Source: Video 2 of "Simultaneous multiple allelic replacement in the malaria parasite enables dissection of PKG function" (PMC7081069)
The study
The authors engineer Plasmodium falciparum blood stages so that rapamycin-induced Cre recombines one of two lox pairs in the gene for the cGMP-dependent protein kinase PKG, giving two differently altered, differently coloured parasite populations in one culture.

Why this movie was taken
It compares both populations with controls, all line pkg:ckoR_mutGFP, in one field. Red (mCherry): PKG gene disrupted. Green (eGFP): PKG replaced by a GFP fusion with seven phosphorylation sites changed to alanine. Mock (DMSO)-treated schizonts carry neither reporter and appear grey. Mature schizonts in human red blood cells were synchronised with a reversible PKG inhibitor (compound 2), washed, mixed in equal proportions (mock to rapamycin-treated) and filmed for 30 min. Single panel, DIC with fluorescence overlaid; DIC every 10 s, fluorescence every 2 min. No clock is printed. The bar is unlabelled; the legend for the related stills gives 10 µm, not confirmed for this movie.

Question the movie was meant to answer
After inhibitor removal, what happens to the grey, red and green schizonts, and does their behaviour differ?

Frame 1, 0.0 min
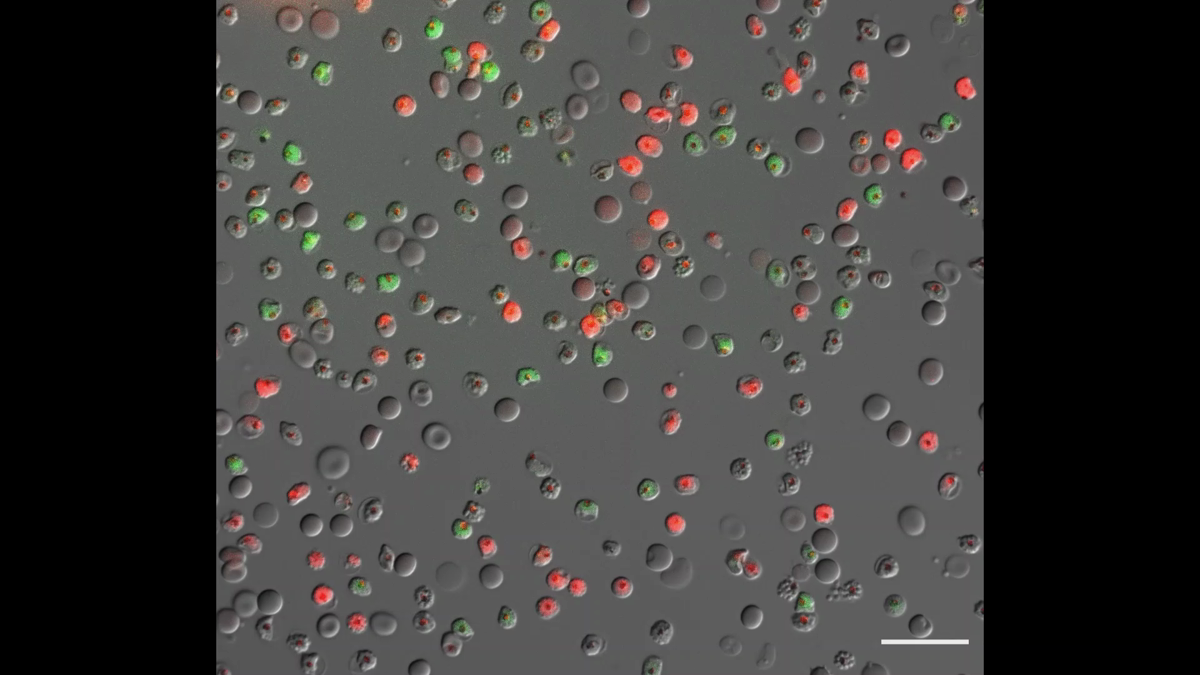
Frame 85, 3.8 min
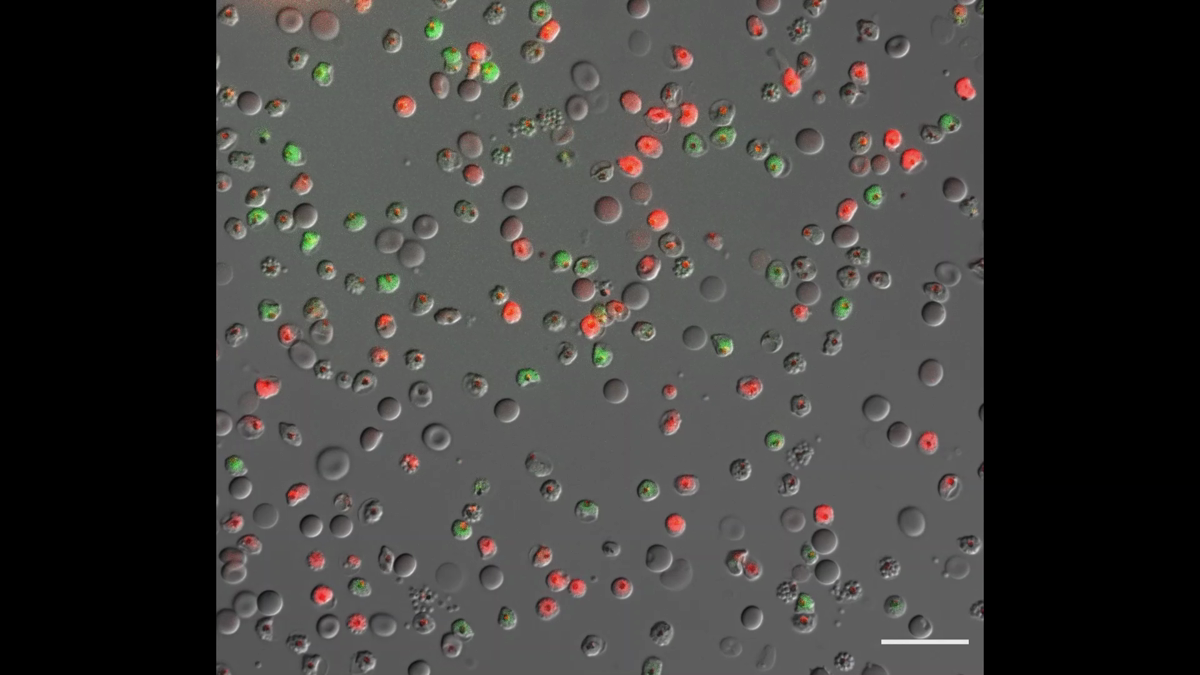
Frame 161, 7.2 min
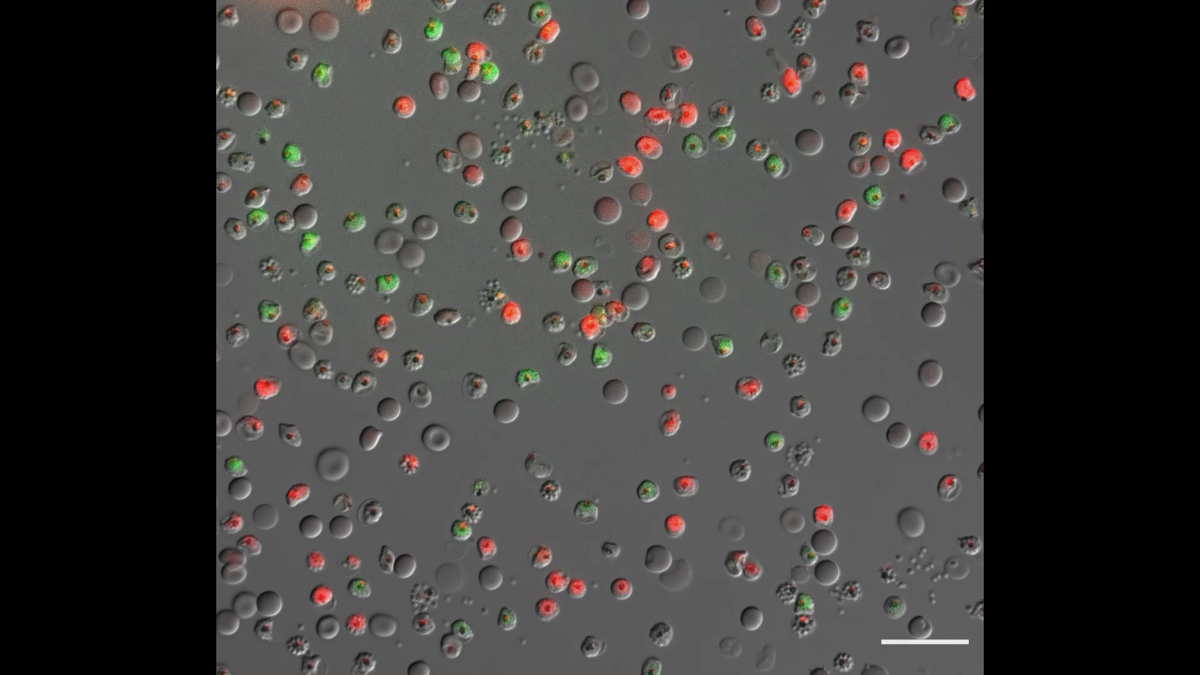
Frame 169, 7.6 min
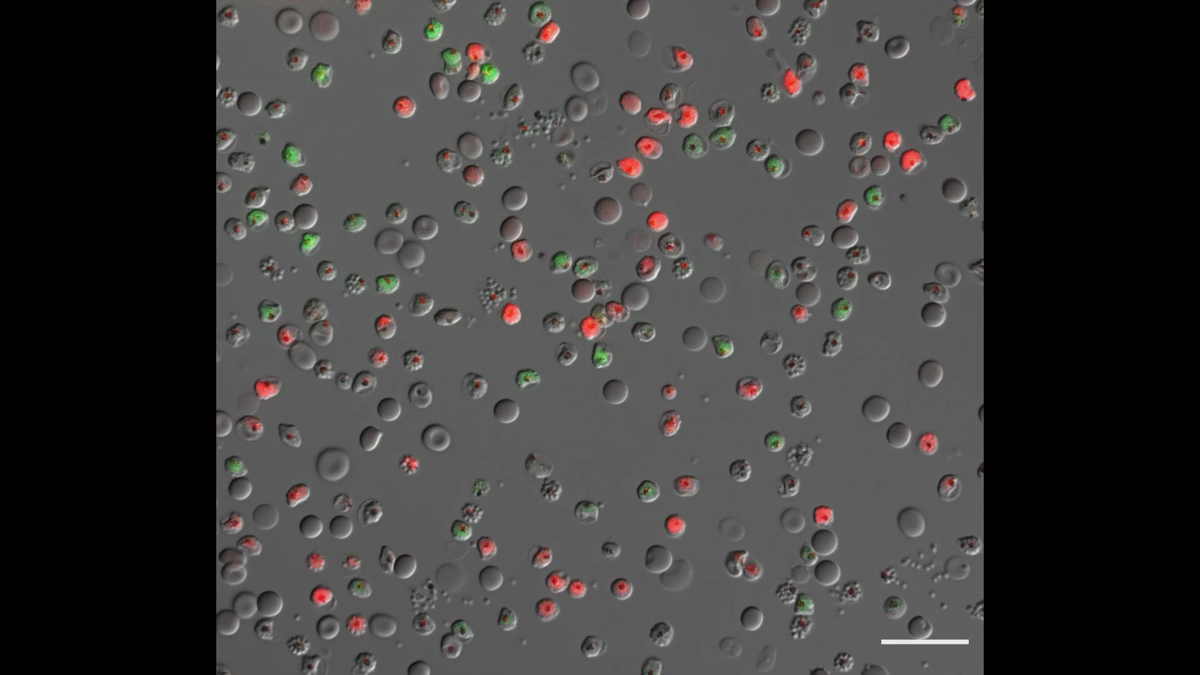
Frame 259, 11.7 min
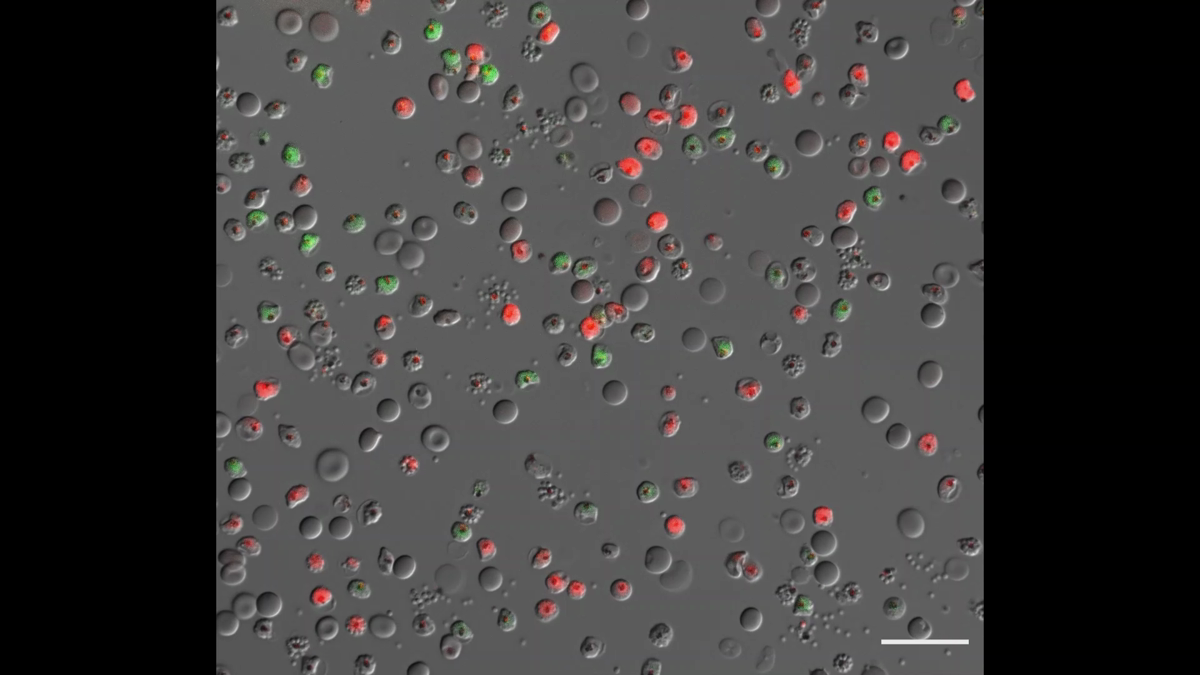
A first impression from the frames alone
Rosettes present at the start never release, although rosettes formed during the movie often burst within about 3 min. Seen: at least two sharply segmented reporter-negative rosettes, with pigment at their centre, look the same from 0.0 to 30.0 min. Parasites that become rosettes during filming often scatter after about 0.5-3 min (notes). Inference: the persistent rosettes are probably not paused in the normal sequence. They may have reached vacuole rupture while still inhibited, or during washing, and then failed at red cell membrane rupture. They may instead have lost both membranes with their merozoites still attached, or be dead. From established work, vacuole and red cell membrane rupture are separable steps, so an early first step could leave a dead end.

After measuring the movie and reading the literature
Some malaria rosettes stay clumped throughout filming
Five of seven rosette-shaped grey parasites present at the start stayed clumped to the end, but so did at least four of 26 that formed during filming, so staying clumped is more frequent in the starting set but not unique to it, and its cause is untested.

What cannot be tested comes first: neither movie has a membrane, phalloidin or viability marker, and filming starts after washout. Why a rosette persists is therefore inference.

When the PKG inhibitor is removed, a mature schizont rounds up, shows its merozoites as a rosette, then bursts. The first reader noticed two rosettes that never burst. Both are real: A and B remain compact from first to last frame. Three more grey rosettes stay clumped, so 5 of 7 present at the start persist; one disperses and one loosens. They are not all frozen: B, c, a and E shift in the first minutes, and E ends with a correlation as low as a burst cell.

Persistence is not confined to the starting set. Of 26 rosettes that form during filming, four (X, q2, q4, p) stay compact, or eight if loosened clumps count. The starting set is nevertheless enriched: 5/7 against 4/26, p=0.009, and p=0.020 with at least 15 nominal minutes of follow-up. Counting loosened clumps only among new rosettes weakens this to p=0.084. In Video 1, 8 of 12 classed initial rosettes stay compact; new ones do so too, but only 2 of about 36 openings picked by image change. That pick favours bursts.

I favour, at about 50%, ordinary poor dispersal: clumps from schizonts that opened before or during preparation, enriched because fast releasers had gone. The arithmetic is a warning: at the filmed rate, five initial persisters need about 33 earlier openings, so sampling alone is strained. A dead end peculiar to early rupture stays possible (about 12%). Three of three PKG-null mCherry rosettes also persist, so the shape is not proof of PKG-driven vacuole rupture; some grey rosettes may be dead or unopened (about 25%). A block between the two membrane ruptures is less likely, because merozoites become visibly motile in that arrest, whereas A, X and p are nearly still.

The paper's relevant text, Figs 3E and 4G, S1, S2 and review history do not discuss or count this. Clumped or trapped merozoites are known in LCAT, SERA5 and MSP1 mutants. What remains is a minority outcome in parasites with working PKG.

All durations are nominal: 111 distinct DIC images with colour renewed every fifth do not fit the stated intervals. Scoring was by eye and unblinded. Filming from before washout with phalloidin, a membrane dye and a viability dye would decide.

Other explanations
(1) Dead, handling-damaged or merely well-segmented unopened cells as main cause, about 25%. For: A is nearly still; 3 of 3 mCherry rosettes look alike and persist without PKG, so the shape need not mean PKG-driven vacuole rupture. Against: early shifting of B, c, a and E. Needed: viability dye; not available.
(2) Vacuole ruptured, red cell membrane intact, as in SERA6 loss, about 10%. For: steps are separable; X and A keep a rounded outline. Against: there, vacuole rupture is recognised by sudden merozoite motility, whereas A, X and p are nearly still. Needed: membrane dye or phalloidin; DIC close-ups do not decide.
(3) Dead end peculiar to rupture under inhibitor or during washing, about 12%, raised after the re-count. For: enrichment among initial rosettes in both movies; the sampling arithmetic. Against: the same end state forms during filming; D disperses. Needed: filming from before washout.
(4) Image artefact, below 3%: DIC images keep updating, drift corrected, neighbours burst.

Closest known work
Nearest: PMC10325081 (passages opened): LCAT-null merozoites often stay clumped after red cell membrane rupture, scored against mock-treated controls. Same: persistent clumps on film. Differs: mutant; I did not read the control value. PMC5500368 (opened): SERA5-null clusters held in residual membrane, some already rupturing when filming began; they disperse over minutes. PMC8167364 (opened): SERA6 or MSA180 loss permits vacuole but not red cell rupture, with motile merozoites. PMC4608996 (opened): loss of surface MSP1 traps merozoites in a partly ruptured cell. PMC3564835 (opened): pre-egress flower stage 6.8 +/- 0.6 min in controls. Left as new: only that this occurs as a minority outcome in grey and PKGsynth_GFP parasites here, and is commoner in rosettes already present at frame 1.

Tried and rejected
The first crop set had wrong coordinates, redone in a check. An automatic ring-texture score for dispersal caught G, H, J, N, Z, q6, q7 and q8 but missed evident bursts (O, U, C, q1), rose for q4, which I scored as compact by eye, and failed at image edges (c, j); not used for counts. If q4 is dropped, strict new persisters are 3/26. Motion does not separate classes: persistent clusters 0.6-5, intact schizonts 0.2-1.5; mCherry L grows more mobile late (1.1 to 4.3). Start-end correlation fails for E (0.42). Change-based picking in Video 1 found only 2 compact persisters in about 36 openings, against a reading that persistence is common among new rosettes. No survival curve was fitted: births before frame 1 are unknown and the clock is unreliable.

